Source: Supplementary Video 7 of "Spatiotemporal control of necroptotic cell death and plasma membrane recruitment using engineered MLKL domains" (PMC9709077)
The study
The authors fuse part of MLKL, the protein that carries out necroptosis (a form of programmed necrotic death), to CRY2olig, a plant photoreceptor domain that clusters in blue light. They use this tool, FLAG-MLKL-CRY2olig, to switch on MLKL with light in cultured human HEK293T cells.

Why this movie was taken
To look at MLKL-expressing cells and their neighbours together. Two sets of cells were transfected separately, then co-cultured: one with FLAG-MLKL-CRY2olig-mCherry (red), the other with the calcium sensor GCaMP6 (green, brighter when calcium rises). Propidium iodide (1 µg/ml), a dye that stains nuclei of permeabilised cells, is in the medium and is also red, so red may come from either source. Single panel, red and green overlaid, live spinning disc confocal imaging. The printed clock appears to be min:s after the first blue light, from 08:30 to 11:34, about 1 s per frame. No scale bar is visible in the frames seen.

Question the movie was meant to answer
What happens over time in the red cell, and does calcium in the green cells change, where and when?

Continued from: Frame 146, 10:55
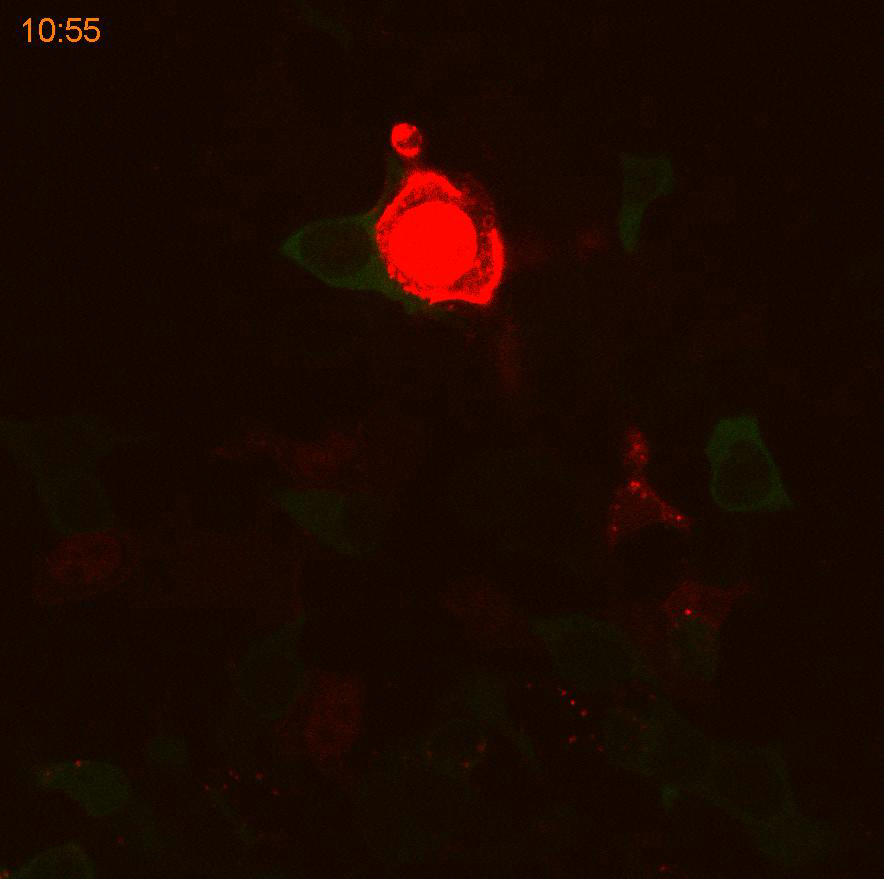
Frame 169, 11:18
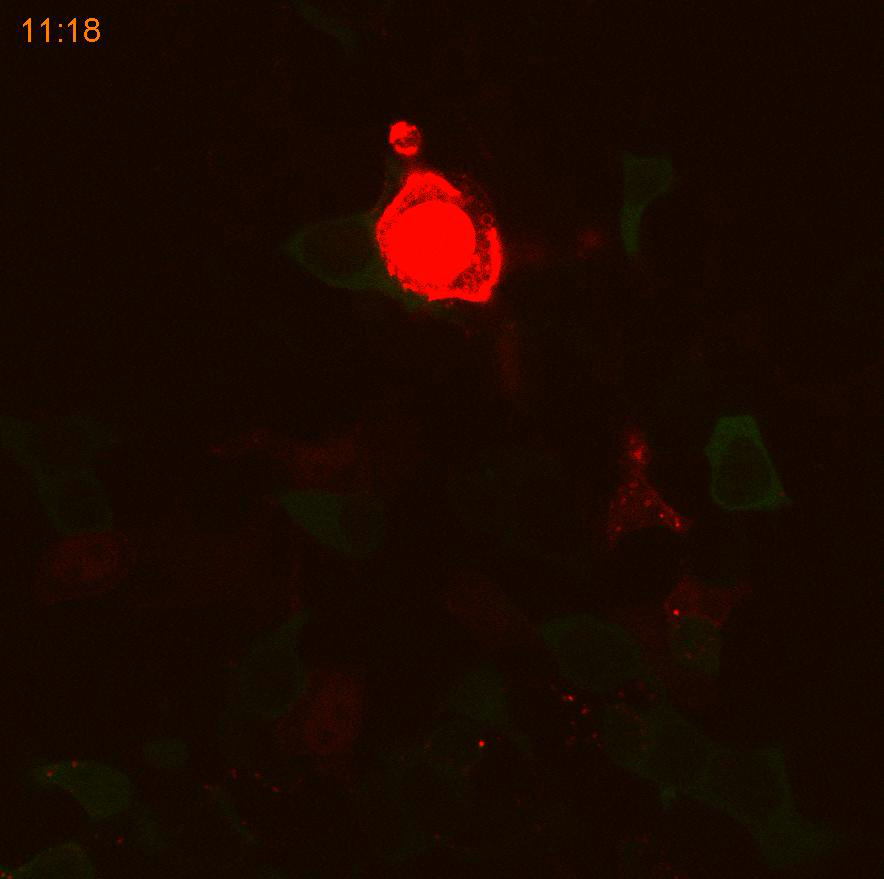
Calcium finally falls in the upper GCaMP6 cell touching the MLKL cell, the last neighbour still clearly raised. Its cytoplasm dims slowly from about 10:52 to 11:14, then levels off around the dark nucleus at somewhat more than half its peak rise. The other GCaMP6 cells barely change, which argues against bleaching. Pumps probably now overtake calcium entry or release, through receptor desensitisation, store depletion or a waning local signal, perhaps because the MLKL cell's ATP is running out. The neighbour therefore recovers beside a cell that appears permeable, which weakens my idea that continued leakage alone would keep it raised.

The MLKL cell keeps its saturated nucleus, so further propidium iodide uptake there cannot be judged, but its cytoplasm still brightens. The bulge over the rim break goes on losing signal and shrinks, as if emptying or collapsing through a leaky membrane. The broken rim, process knob and the small ring-like vesicle near the break persist, so that vesicle is stable over this interval, though its origin remains unclear. The dimmer MLKL cells gain neither a rim nor a nuclear rise, consistent with too little MLKL to permeabilise them by now.

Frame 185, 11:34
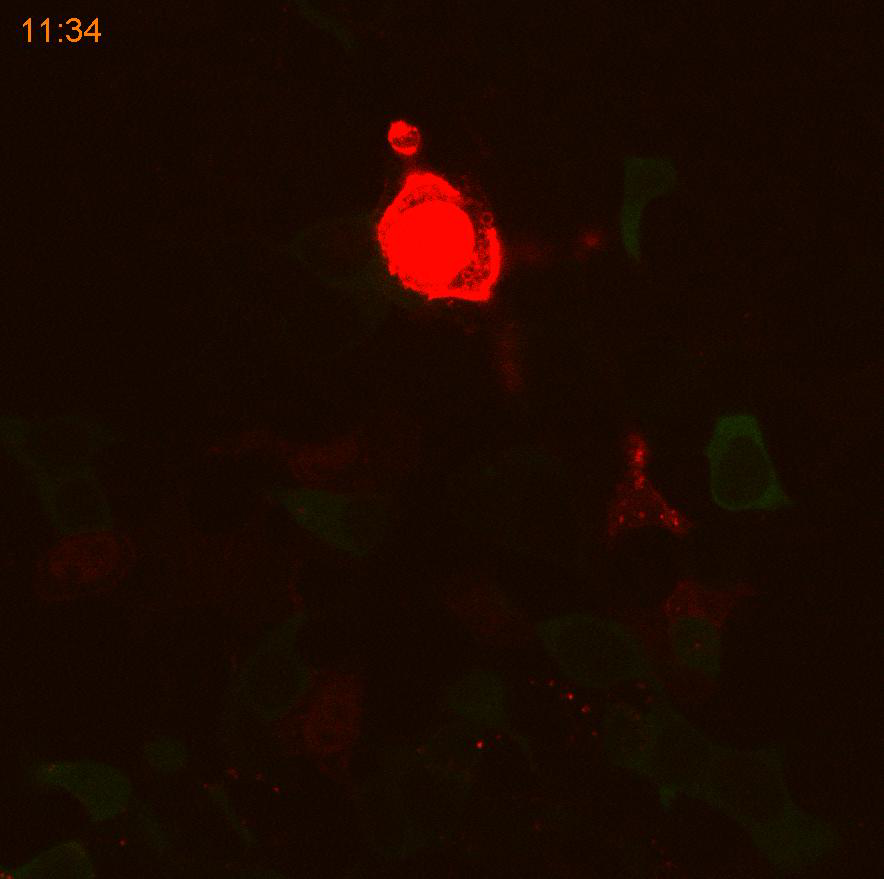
Calcium pulses once more in the lower GCaMP6 cell touching the MLKL cell, about 80 s after the wave, so its calcium-release machinery has recovered. Still dark at 11:23, its cytoplasm is bright by 11:26, remains raised at 11:29, and fades to background by 11:34. This brief rise, with the nucleus staying darker, resembles its solo pulse before the wave and probably reflects ER release followed by pump clearance.

The upper touching neighbour instead loses most of its remaining signal, and no other GCaMP6 cell joins. A local trigger leaking from the MLKL cell, perhaps ATP, or an intrinsic oscillation could explain this, but there is no second field-wide burst. Refractoriness therefore no longer explains this neighbour's silence, though others could still be refractory.

The MLKL cell keeps its saturated nucleus, broken rim and vesicle, while the bulge over the break has faded to a faint, shrunken remnant. The movie thus ends with this cell probably permeable and locally breached rather than burst as a whole, having most likely released its main signal when its surface first gave way near 10:03.

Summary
Blue light clusters CRY2olig, bringing MLKL together without the usual upstream kinase step. At 08:30, one strongly expressing cell already carries an MLKL rim at its membrane. From 08:34 to 10:02, a few GCaMP6 cells, mainly two touching neighbours but also some farther away, show calcium pulses, while the MLKL cell contracts by about 9% in outline. At 10:03 dim cytoplasm bulges past the rim, the nucleus starts to swell and calcium rises beside the cell; by 10:04 the rim splits under the bulge. Calcium is up in a surrounding ring of cells by 10:04 and across most of the field by about 10:11. A diffusible signal, perhaps ATP, probably triggers ER release, with possible relay between cells. The rim break stops widening by about 10:14, and a knob on the cell's process swells. Calcium then falls unevenly, mostly by about 10:44, as pumps presumably clear it; the upper touching neighbour recovers last, from about 10:52 to the end. The MLKL cell's nucleus dims by about a third until 10:18, brightens from about 10:20 and saturates near 10:47, probably through propidium iodide entry. The bulge fades and shrinks. The cell is breached locally but does not balloon by 11:34, and the dimmer MLKL cells form no comparable rim.

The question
The movie answers this largely. In order, the MLKL cell's surface gives way (10:03 to 10:04), GCaMP6 cells near it rise in the same second or the next, the response spreads to distant cells by 10:11, and nuclear signal climbs from about 10:20. The start of the bulge and the first calcium rise fall in one frame, so their order is not resolved. Touching neighbours also pulse before 10:03, and the lower one again at 11:25. The nuclear gain suggests permeabilisation, but mCherry and propidium iodide share a channel, so dye entry could start before 10:20, hidden by the loss of fusion protein signal. In a companion co-culture (Supplementary Video 8), where MLKL carries a green tag and no dye shares its channel, the rim also breaks, neighbours respond transiently, and the nucleus dims without recovering; this supports dye as the source of the later gain here. The movie shows one main MLKL cell and no MLKL-free control, and it identifies neither the released signal nor proves MLKL caused the wave.

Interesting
First, the nucleus enlarges by more than a quarter in area within 8 s of the bulge, while its signal falls. Swelling could dilute the fusion protein enough to explain much of the dimming, with some escape into the cytoplasm; moderate confidence. A far-red or other spectrally separate viability dye would separate this from dye entry.

Second, the dye-like gain is clearest on the side of the nucleus facing the rim break, and the bulge there has little MLKL and a sharp edge. The MLKL-rich surface may tear, with a bleb of other membrane acting as the leak; a ring-like vesicle appears at the break later. Low to moderate confidence. A membrane marker with tagged CHMP4B, with and without ESCRT inhibition, would show whether this is a tear, a bleb or repair.

Third, touching neighbours pulse before and after the wave, often starting at the contact, and sometimes apart from each other. A few cells not in contact pulse too. Intermittent leakage and intrinsic oscillations are both possible; the pulses are clear, their cause is not. An extracellular ATP sensor, apyrase, purinergic blockers and MLKL-free co-cultures could separate these, and apyrase would also test whether ATP carries the wave.

